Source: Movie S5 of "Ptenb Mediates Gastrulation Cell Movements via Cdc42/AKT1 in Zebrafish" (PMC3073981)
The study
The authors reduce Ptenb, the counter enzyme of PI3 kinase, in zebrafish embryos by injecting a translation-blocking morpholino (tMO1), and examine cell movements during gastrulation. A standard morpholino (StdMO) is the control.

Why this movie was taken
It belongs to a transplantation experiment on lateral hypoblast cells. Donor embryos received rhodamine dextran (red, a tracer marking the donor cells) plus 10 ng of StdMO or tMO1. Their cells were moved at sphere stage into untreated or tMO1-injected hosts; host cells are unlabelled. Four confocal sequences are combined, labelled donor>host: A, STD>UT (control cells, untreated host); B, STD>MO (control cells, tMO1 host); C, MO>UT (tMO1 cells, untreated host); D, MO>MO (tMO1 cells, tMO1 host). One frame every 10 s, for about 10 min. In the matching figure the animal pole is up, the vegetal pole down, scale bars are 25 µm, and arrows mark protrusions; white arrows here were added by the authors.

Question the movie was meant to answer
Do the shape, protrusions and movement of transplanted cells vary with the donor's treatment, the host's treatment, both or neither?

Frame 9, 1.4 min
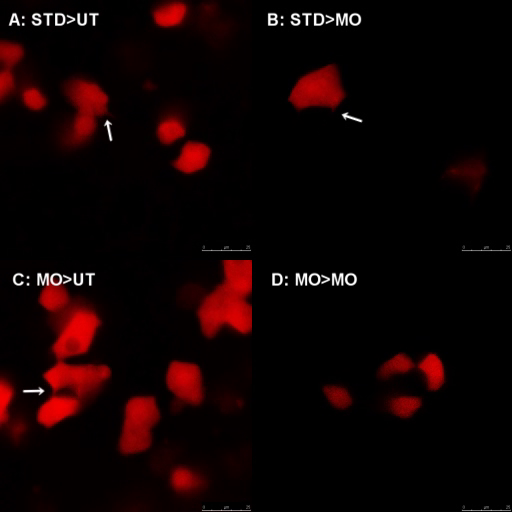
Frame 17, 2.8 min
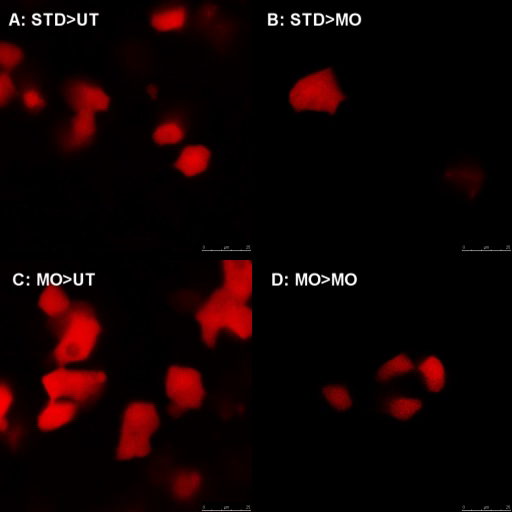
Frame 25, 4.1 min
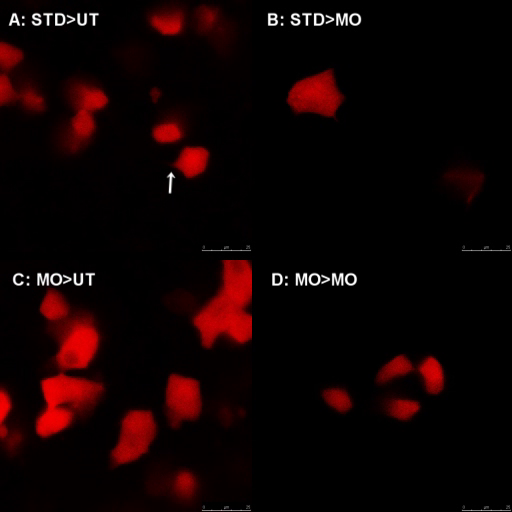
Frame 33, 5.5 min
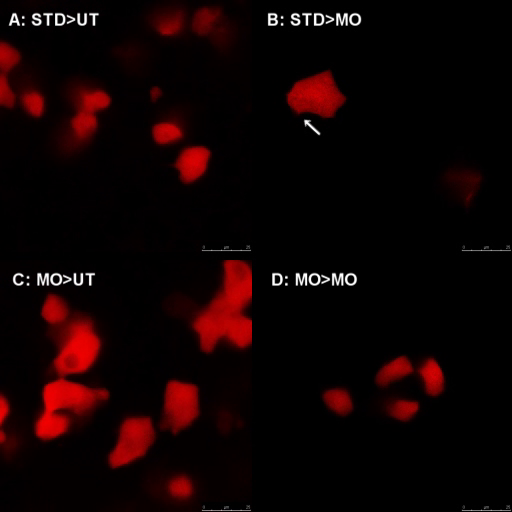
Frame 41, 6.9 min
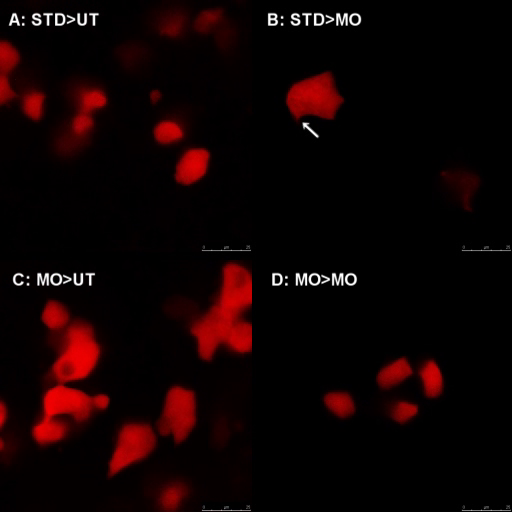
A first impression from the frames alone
One cortical site of a Ptenb-depleted cell blebs repeatedly, then holds a necked bead and becomes a blunt process. Seen: a rounded bulge forms, shrinks and reforms at the same tip near 0.5, 2.4-3.6 and 5.3-5.9 min. From about 6.6 min a necked bead stays for roughly 2-3 min, then its neck widens until it is a blunt process by 9.7-10.0 min. Known: blebs usually retract within about a minute as actomyosin cortex re-forms, and normal zebrafish mesendoderm cells also bleb. Inference: the cortex at this site may be persistently weak, or excess PIP3 may favour actin assembly inside a bleb and convert it to a protrusion. The switch from transient to retained is the unusual part, and it comes from one cell. A host cell constricting the neck is an alternative.

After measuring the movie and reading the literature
Repeated bulging at one end of one cell
One transplanted zebrafish cell repeatedly pushes out and pulls back a small round bulge at the same end, then keeps the last one for a few minutes; this looks like the ordinary blebbing of these embryo cells and cannot be tied to the missing gene.

What cannot be tested comes first: there are no matched control bleb lifetimes, no z-stack and no membrane, actin, myosin or PIP3 marker. Any role of Ptenb in this sequence is untested.

What is seen is real, in 1 of 1 tip followed. Cells in the zebrafish gastrula make blebs, round bulges of membrane, among other protrusions. At one end of the middle cell a smooth bulge appears by frame 3, shrinks by frames 7-8 and returns repeatedly. The tip position has nine peaks, of which five before retention are clear outward excursions (frames 3, 14, 22, 26, 34); tip brightness agrees at four of those five. A neck is then detected in 17 of 17 frames from 40 to 56, about 2.7 min, but is only 1-3 pixels narrower than the 7-8 µm bead.

The end of the story is narrower than the first reader wrote. The neck gains only about two pixels in width while brightening from 113 to 207, and the tip retreats 2-3 µm and loses area. The blunt process is a bulge merging and shortening. Depth also changes: the lower cell fades from 238 to 170, and the tip itself dims to 88 and returns to 203. This does not explain the fast early bulges but may shape the late phase.

Controls do not settle the cause. One control donor (A left) shows seven peaks in extent, SD 1.32 against 0.81 µm, but drifts out of plane. Contour counts gave 0 events in A lower right, 2 in A upper right and 0 in B, yet B was missing early and the count missed small bulges I see in A lower right. No control was shown to retain a bead. The four DIC movies were sampled, not scored.

The source paper calls blebbing normal in control prechordal plate cells and says morphant cells had the same protrusions. Its Fig. 9C shows this knob without marking it. The nearest paper opened, PMC5010735, shows transplanted mesendoderm cells alternating blebs and actin-rich protrusions; a review says some blebs are followed by a consecutive bleb or not retracted. What is left as new is one time-course in one cell.

I judge ordinary blebbing with a last bleb absorbed during reshaping most likely (about 60%), with depth change next (about 25% for the late phase). A Ptenb-specific conversion is possible, at about 5-8%, with nothing in this movie to support it.

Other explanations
1. Depth change makes a continuous process look like a bead (about 25% for the late phase). For: neighbours fade or brighten, and the tip dims to 88 and returns to 203. Against: the early bulges are fast and local.
2. Ptenb loss weakens the cortex locally or PIP3-driven actin stabilises the bleb (about 8%). For: more F-actin in morphants in the paper's text. Against or untested: 1 cell, no reporter, no rescue; the paper's velocities group by host rather than donor treatment (Fig. 9E), and this host is untreated.
3. An unlabelled host cell squeezes the neck (about 7%). Hosts are invisible, so untested; the neck is only 1-3 px narrower than the bead.

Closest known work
Nearest: PMC5010735 (opened, passages): single transplanted zebrafish mesendoderm cells alternate blebs and actin-rich protrusions. Same cell class and transplantation approach; differs in no Ptenb test and, in the passages read, no bead retained at one site.
PMC2994655 (opened, passages): wild-type mesendoderm cells make blebs, and weaker membrane-to-cortex attachment makes them larger and more frequent; no Ptenb.
PMC9337749 (review; opened, passages): re-formed cortex can retract a bleb or form a consecutive one, and some large blebs are not retracted; discusses PIP3; other cells.
PMC4632591, PMC5532237 and PMC4552846: openings only, on bleb retraction, site selection and inositol lipids.
Left as new: one time-course of repeated bulging and retention at a single site in one Ptenb-depleted donor cell.

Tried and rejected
Fixed-threshold widths broke at the cell's faint lower edge; replaced by FWHM. Cross-cell contour counts: C right and C low merge and give false jumps of 8-14 µm; B was missing in early sampled frames; the script stopped at D, so panel D and the C middle cell have no count there. The C tip was measured separately, in a different way from the a check counts, so they should not be compared. Control A left's eighth peak (frame 58) was dropped because only 26 px remained. Saturation and duplicated frames rejected as causes. Searches in checks gave no zebrafish Ptenb bleb case.

